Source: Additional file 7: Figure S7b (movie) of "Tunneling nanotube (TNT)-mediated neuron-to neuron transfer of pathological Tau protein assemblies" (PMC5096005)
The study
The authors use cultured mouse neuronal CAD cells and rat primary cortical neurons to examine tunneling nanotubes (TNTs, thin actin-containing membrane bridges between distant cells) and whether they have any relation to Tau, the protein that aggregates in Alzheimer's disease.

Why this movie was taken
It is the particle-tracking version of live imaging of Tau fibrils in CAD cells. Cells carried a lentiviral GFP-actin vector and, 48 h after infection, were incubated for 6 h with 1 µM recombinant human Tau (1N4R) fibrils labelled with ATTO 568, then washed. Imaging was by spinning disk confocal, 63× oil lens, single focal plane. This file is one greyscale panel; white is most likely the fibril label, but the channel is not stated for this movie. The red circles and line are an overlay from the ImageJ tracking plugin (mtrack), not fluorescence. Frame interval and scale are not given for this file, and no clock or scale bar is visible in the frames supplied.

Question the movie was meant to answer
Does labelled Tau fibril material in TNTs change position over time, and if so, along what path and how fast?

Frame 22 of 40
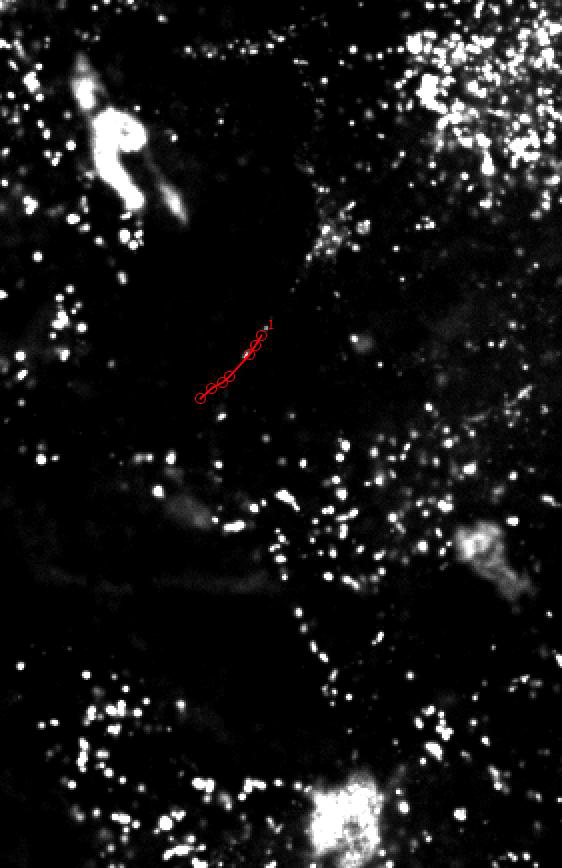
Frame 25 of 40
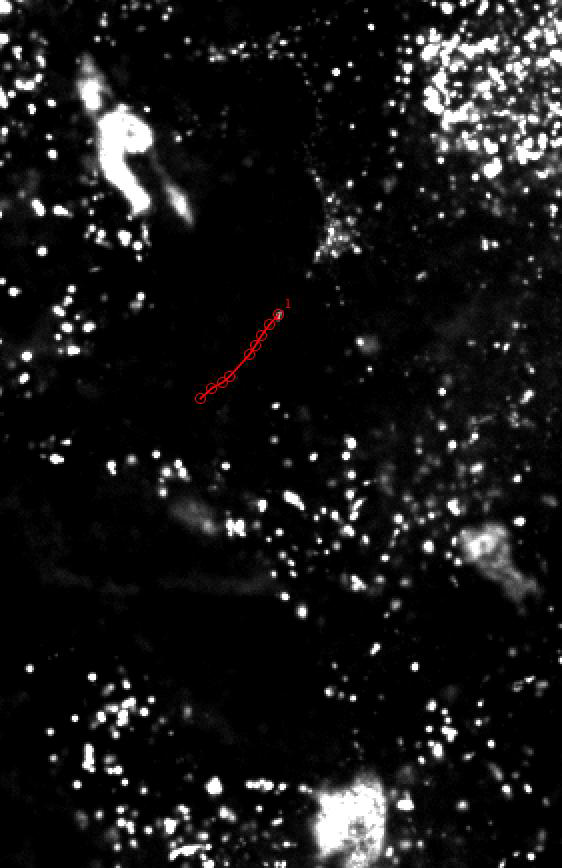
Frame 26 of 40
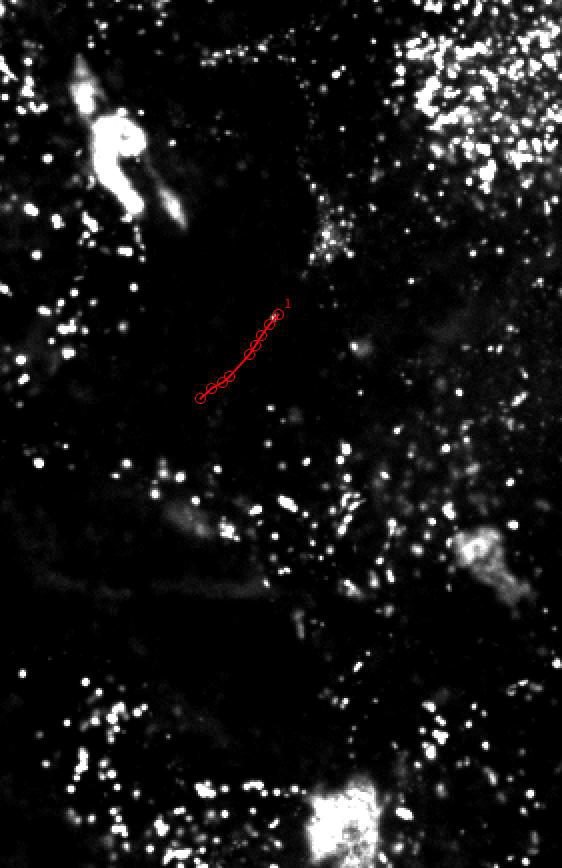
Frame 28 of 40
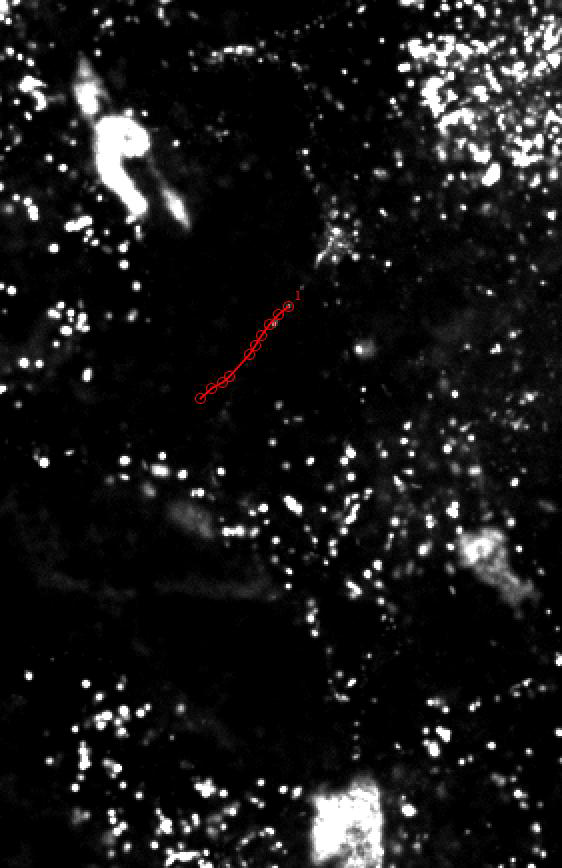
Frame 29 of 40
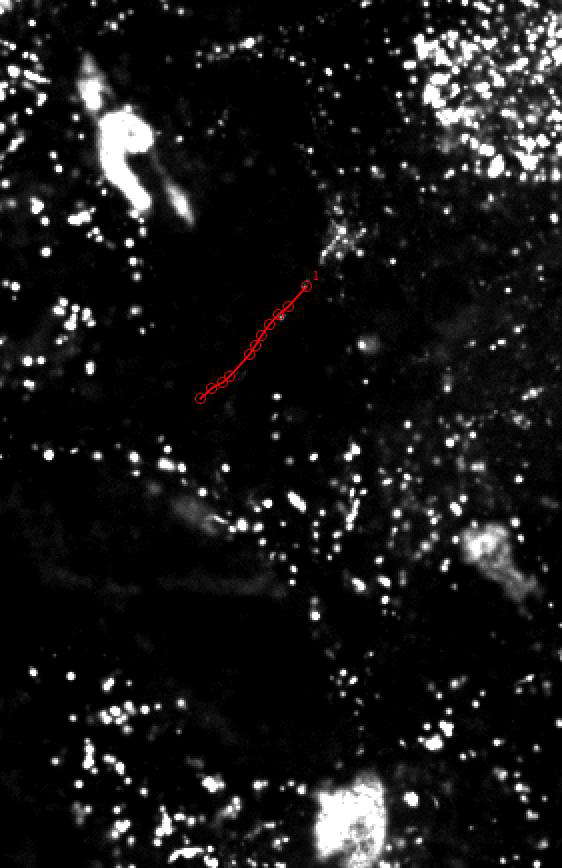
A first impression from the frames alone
An elongated Tau compartment travels out from the central patch to the tip of the row, pauses, then reverses along almost the same line. The notes mention this punctum only at its departure (frame 22) and at the end. Followed frame by frame, an elongated spot lies near the central patch in frames 22-24 and steps obliquely outward in frames 25-28. It waits near the point where the two lines of puncta meet in frames 28-31, then backs up the same line to about frame 36. It stays slightly elongated, roughly along its path for much of the trip, while a fainter dot behind it hardly moves in frames 26-30. The large masses nearby show only small drift. A round trip on one line fits bidirectional motor transport of a tubular endosome or a lysosome holding a fibril. It differs from the thin process, where the resolved carriers make no comparable return. Identity is least certain at the larger step from frame 25 to 26.

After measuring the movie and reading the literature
Tau-loaded spot runs out, pauses, comes halfway back
In one living neuron-like cell, one bright spot of labelled Tau fibrils moved about 7 micrometres along a line, paused, and backed up the same line about halfway, which is what ordinary two-way transport inside cells looks like; which motors or tracks moved it was not tested.

The tests that would establish the cause, namely tubulin, a lysosome marker or motor inhibition, do not exist for this field, and the event could not be tested in an independent movie. What follows rests on one spot in one cell.

CAD cells that have taken up labelled Tau fibrils hold many bright puncta. One, between the central and lower patches, does run out and come back, with corrections. After drift removal it follows one line (98.5% of positional variance). It backs slightly in frames 22-24, makes seven outward steps to frame 31, slowing as it goes, then five inward steps to frame 36. The return covers 48% of the outward run, so it is not a full round trip. At an inferred 0.098 µm per pixel and about 6 s per frame, the run is about 6.7 µm at up to 15 µm/min averaged over frames 24-28, and the return about 6.5 µm/min.

Could two spots have been exchanged? It is the only bright small spot near the line. The weak join is frame 24 to 25, where a 24.6-pixel step ends on top of a fainter dot. Without it, run, turn and return remain in frames 25-36. Could the edge have moved? The actin beneath shifts at most 2.4 pixels, and the fainter dot moves outward while the bright spot returns. Could the file be out of order? The nanotube peak also steps back in frames 22-24, but sorting frames by similarity restores the file order exactly.

The best explanation is an endosome or lysosome carrying fibrils and moved by opposing motors. Motion is seen; compartment, motors and a microtubule track are inferred. The site is broad and actin-rich, so myosin is not excluded, and 'tubular' is unsupported at this resolution.

Several measurements count against a striking story. In the same film the nanotube peak averages 4.7 µm/min with some fast steps and three apparent back-steps, so the contrast is about threefold outward and slight on the return. A field-wide search did worse than shuffled frames. The primary-neuron movies were uninformative.

The paper reports only movement in nanotubes at 2.83 ± 1.99 µm/min; Figs 5, 6, 7 and S7 and the text read do not describe this event. The nearest paper opened, PMC8291706, puts α-synuclein fibrils in CAD-cell lysosomes and notes bidirectional lysosome movement; runs, pauses and reversals occur with purified motors. What remains new is one Tau-labelled example: an ordinary behaviour, modest in interest.

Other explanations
1) Two puncta exchanged or a focus change. For: single plane, 6 s sampling, 24.6 px join at f24-25 with overlap. Against: without that join, f25-36 still shows outward run, turn and return, with steps of 18 px or less and one bright candidate; a separate linker joined f26-40. About 0.1.

2) Margin moves out and back. Against: opposite motion of a dot on the line; actin shift 2.4 px or less against 68 px. About 0.01.

3) Misordered frames. For: spot and TNT peak both step back in f22-24. Against: similarity re-sorting restores file order. About 0.01.

4) Actin/myosin transport. For: actin-rich site, and the paper favours actin for TNT cargo. Against: fast outward steps and no moving actin feature, neither decisive. About 0.25.

5) Confined diffusion. Against: seven outward then five inward axial steps in a row. About 0.03.

6) Fibril on the outer membrane. One plane cannot exclude it. About 0.05.

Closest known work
Nearest: PMC8291706 (opened, passages): α-synuclein fibrils in lysosomes of CAD cells, peripheral lysosome redistribution, TNT transfer; says lysosomes move bidirectionally along microtubules. Same cell line and idea; different protein, and the passages read show no single fibril carrier reversing. What is left as new is one Tau-labelled example.

PMC5096005 (opened): same recording; reports one-way movement in TNTs.
PMC10662051 (opened, passages): vesicles with dynein and kinesin-3 run, pause and reverse in vitro; same pattern, no fibrils.
PMC9118757 (opened, passages): endosome and lysosome runs and pauses in mouse neurons given α-synuclein or Aβ assemblies; tracks nanodiamonds or LysoTracker, not Tau.
PMC4789229 (opened, passages): α-synuclein, Aβ42 and HTTExon1 fibrils carried both ways in axons; bulk amounts, no Tau.
PMC9452499 (opened): commentary on bidirectional lysosome transport.
PMC3561572 (remembered lead on Tau transport both ways) is not in the open collection: untested, and it could remove what is left as new.

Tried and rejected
'About five times faster than nanotube cargo' (my earlier wording): withdrawn. Same-film measurement gives ~3x outward and ~1.4x for the return.

'Nanotube carriers never return': not upheld. The TNT kymograph is mainly one-way, but the followed peak has 3 apparent back-steps.

Margin translation: rejected. Misordered frames: rejected.

How common reversals are: cannot be said; the linker did worse than shuffled frames.

Contact between fast spot and slow dot after f34: one event, dots no longer resolved in f34, not claimed.

Primary-neuron repeat: uninformative. A check returned nothing and was replaced.

